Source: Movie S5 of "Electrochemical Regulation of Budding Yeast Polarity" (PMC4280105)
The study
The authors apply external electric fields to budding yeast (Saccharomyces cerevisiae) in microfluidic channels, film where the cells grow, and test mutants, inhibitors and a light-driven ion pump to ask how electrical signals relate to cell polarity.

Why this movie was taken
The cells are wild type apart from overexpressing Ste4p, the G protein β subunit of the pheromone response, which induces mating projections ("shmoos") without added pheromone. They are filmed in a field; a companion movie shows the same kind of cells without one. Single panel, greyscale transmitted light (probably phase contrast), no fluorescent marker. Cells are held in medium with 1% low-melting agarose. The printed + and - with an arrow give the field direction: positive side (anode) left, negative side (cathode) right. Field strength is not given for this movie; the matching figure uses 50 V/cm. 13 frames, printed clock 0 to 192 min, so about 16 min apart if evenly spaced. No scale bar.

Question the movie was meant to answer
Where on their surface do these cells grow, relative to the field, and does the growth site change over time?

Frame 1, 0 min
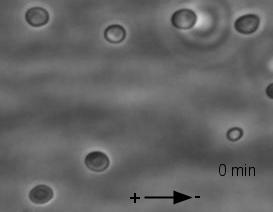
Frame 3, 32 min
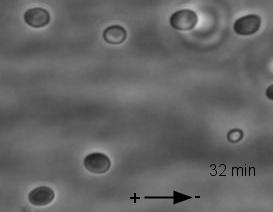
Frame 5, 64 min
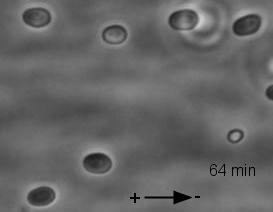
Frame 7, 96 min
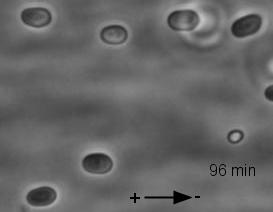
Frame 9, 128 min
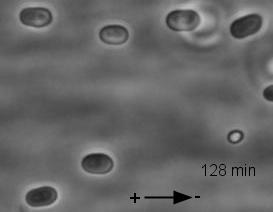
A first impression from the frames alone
Sustained growth at two opposite poles in a yeast that normally picks one site. Seen: every fully visible larger cell advances both its anode-facing and cathode-facing ends through most of the movie and becomes a blunt capsule resembling fission yeast, with no bud or narrow shmoo tip. Established: competition for shared polarity factors usually leaves a budding yeast with one Cdc42p site, and wild-type cells given pheromone in a field make one anode-facing projection. Inference: receptor-independent Gβγ all around the cell may sustain sites that the field confines to its two poles. Less conventionally, the two ends may not be equivalent. The anode end could be driven by the Gβγ-Far1p mating route and the cathode end by the bud-type Cdc24p/Bem1p route, if, as I recall from this study, buds and shmoos orient to opposite electrodes. One cell would then show both field responses at once.

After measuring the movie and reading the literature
Yeast lengthen both ways; one end perhaps pushed
In six of six yeast cells with the mating signal switched on, both ends move outward along an electric field, but the end facing the negative electrode nearly keeps its original outline, so it may be pushed through the gel by growth at the other end; where new wall is added was not imaged.

What cannot be shown comes first: no marker in this movie says where wall is added, so neither one nor two growth sites is proved.

Budding yeast normally grows from one site. The first reader saw Ste4p-overexpressing cells in a field extend both electrode-facing ends and proposed two sustained sites, perhaps a mating one at the anode and a budding one at the cathode.

The displacement is real in 6 of 6 large cells of this one movie. They lengthen by 10-14 px, widen by at most 2.3 px and gain about 1.7-fold in area. A small non-growing cell keeps its area, with tip jitter of 0.1 px. After subtracting its drift, the anode end advances 5.7-9.8 px and the cathode end 1.9-4.7 px. Without that correction BM is nearly equal and BL reversed, and drift is uneven, so the asymmetry is uncertain in those two. Without a field, 3 of 3 measured cells of the same strain widen in both axes instead.

Moving outward is not the same as growing. The cells sit in 1% agarose, and growth at one end can push the other. The frame-1 cathode cap overlays the final outline better than the anode cap does in 6 of 6 cells, though by only 0.06-0.10 px in two. The cathode side keeps nearly its old width; the anode side is clearly wider in 4 of 6, not in TL or BM. Two of two measured alpha-factor shmoos with one projection also shift their back edge, without drift correction. Against this reading: a growing tip can keep its shape, a slower one should change less, I found no consistent neck, and I did not run the shape test on a known one-ended cell.

The paper scores these cells as anodal: Fig 1F marks only the anode end of BM and BL, and Fig 1G plots strong anodal orientation. It already proposes rival anodal and cathodal pathways, so that idea is the authors'. In the parts I read it does not mention the advancing cathode end. Elsewhere, coexisting polarity sites are known in yeast with more polarity protein (PMC8116050).

I put one anodal zone with recoil at about 55%, two unequal zones at about 33%, and a patch alternating between poles at about 6%. What remains new is narrow: both ends move outward at once, unequally reshaped, in six cells. The two-pole mechanism and its Far1p and bud-type assignments are untested.

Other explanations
1) Two real growth zones, stronger anodal and weaker cathodal (about 33%). For: both ends advance steadily in 6/6 against the inert control; near-equal advance in BM and BL; the paper names a dominant anodal and a secondary cathodal pathway. Against: cathode outline near-unchanged in 6/6; authors score anode only. Test needed: pulse-labelled wall.
2) One patch alternating between poles (about 6%). For: Ste4-OE polarity wanders without a field; increments anticorrelate in 2/6. Against: not in the other 4/6; both ends advance in all 48-min bins. Faster alternation is not testable at 16 min.
3) Isotropic swelling or focus change (under 3%). Against: side growth at most 2.3 px versus 10-14 px lengthening; control flat.
4) Drift as sole cause of cathode advance (under 3%). Against: needs about 3-6 px of rightward raw drift; control moved 1 px and four of six centroids move left by 1.3 px or more.
Far1p route at anode with bud-type route at cathode in one cell: no test in any movie here.

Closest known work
Nearest: PMC4280105 (source, opened): same cells, scored as anodal; two sites in one cell only in sequence after field reversal (S3). Left as new: only that both ends move outward at once in 6/6 cells, with unequal reshaping.
PMC8116050 (opened, passages): larger cells or excess polarity proteins let several polarity sites coexist and give multiple buds; no field.
PMC1885950 (opened, passages): Candida germ tubes emerge almost only at the cathode-facing pole; single-ended.
PMC4728132 (not opened, abstract opening): competition normally leaves one site.
PMC9027094 (not opened, abstract opening): mobile polarity sites guided by pheromone.
Searches for two-ended fungal growth in a field found no match; they cover open titles and abstracts only.

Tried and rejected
Background registration for drift: hit the search limit; inert cell used. Linear drift-field fit: confounded by growth. Waist as neck landmark: minima at most about 0.5 px, absent in 4/6, rejected; this counts against a clear one-sided neck. Kymographs for internal landmarks: ambiguous. Alternation: not consistent. S6 edge tracing failed where cells touch. Not run: shape test on a known one-ended shmoo or a simulated two-ended capsule.

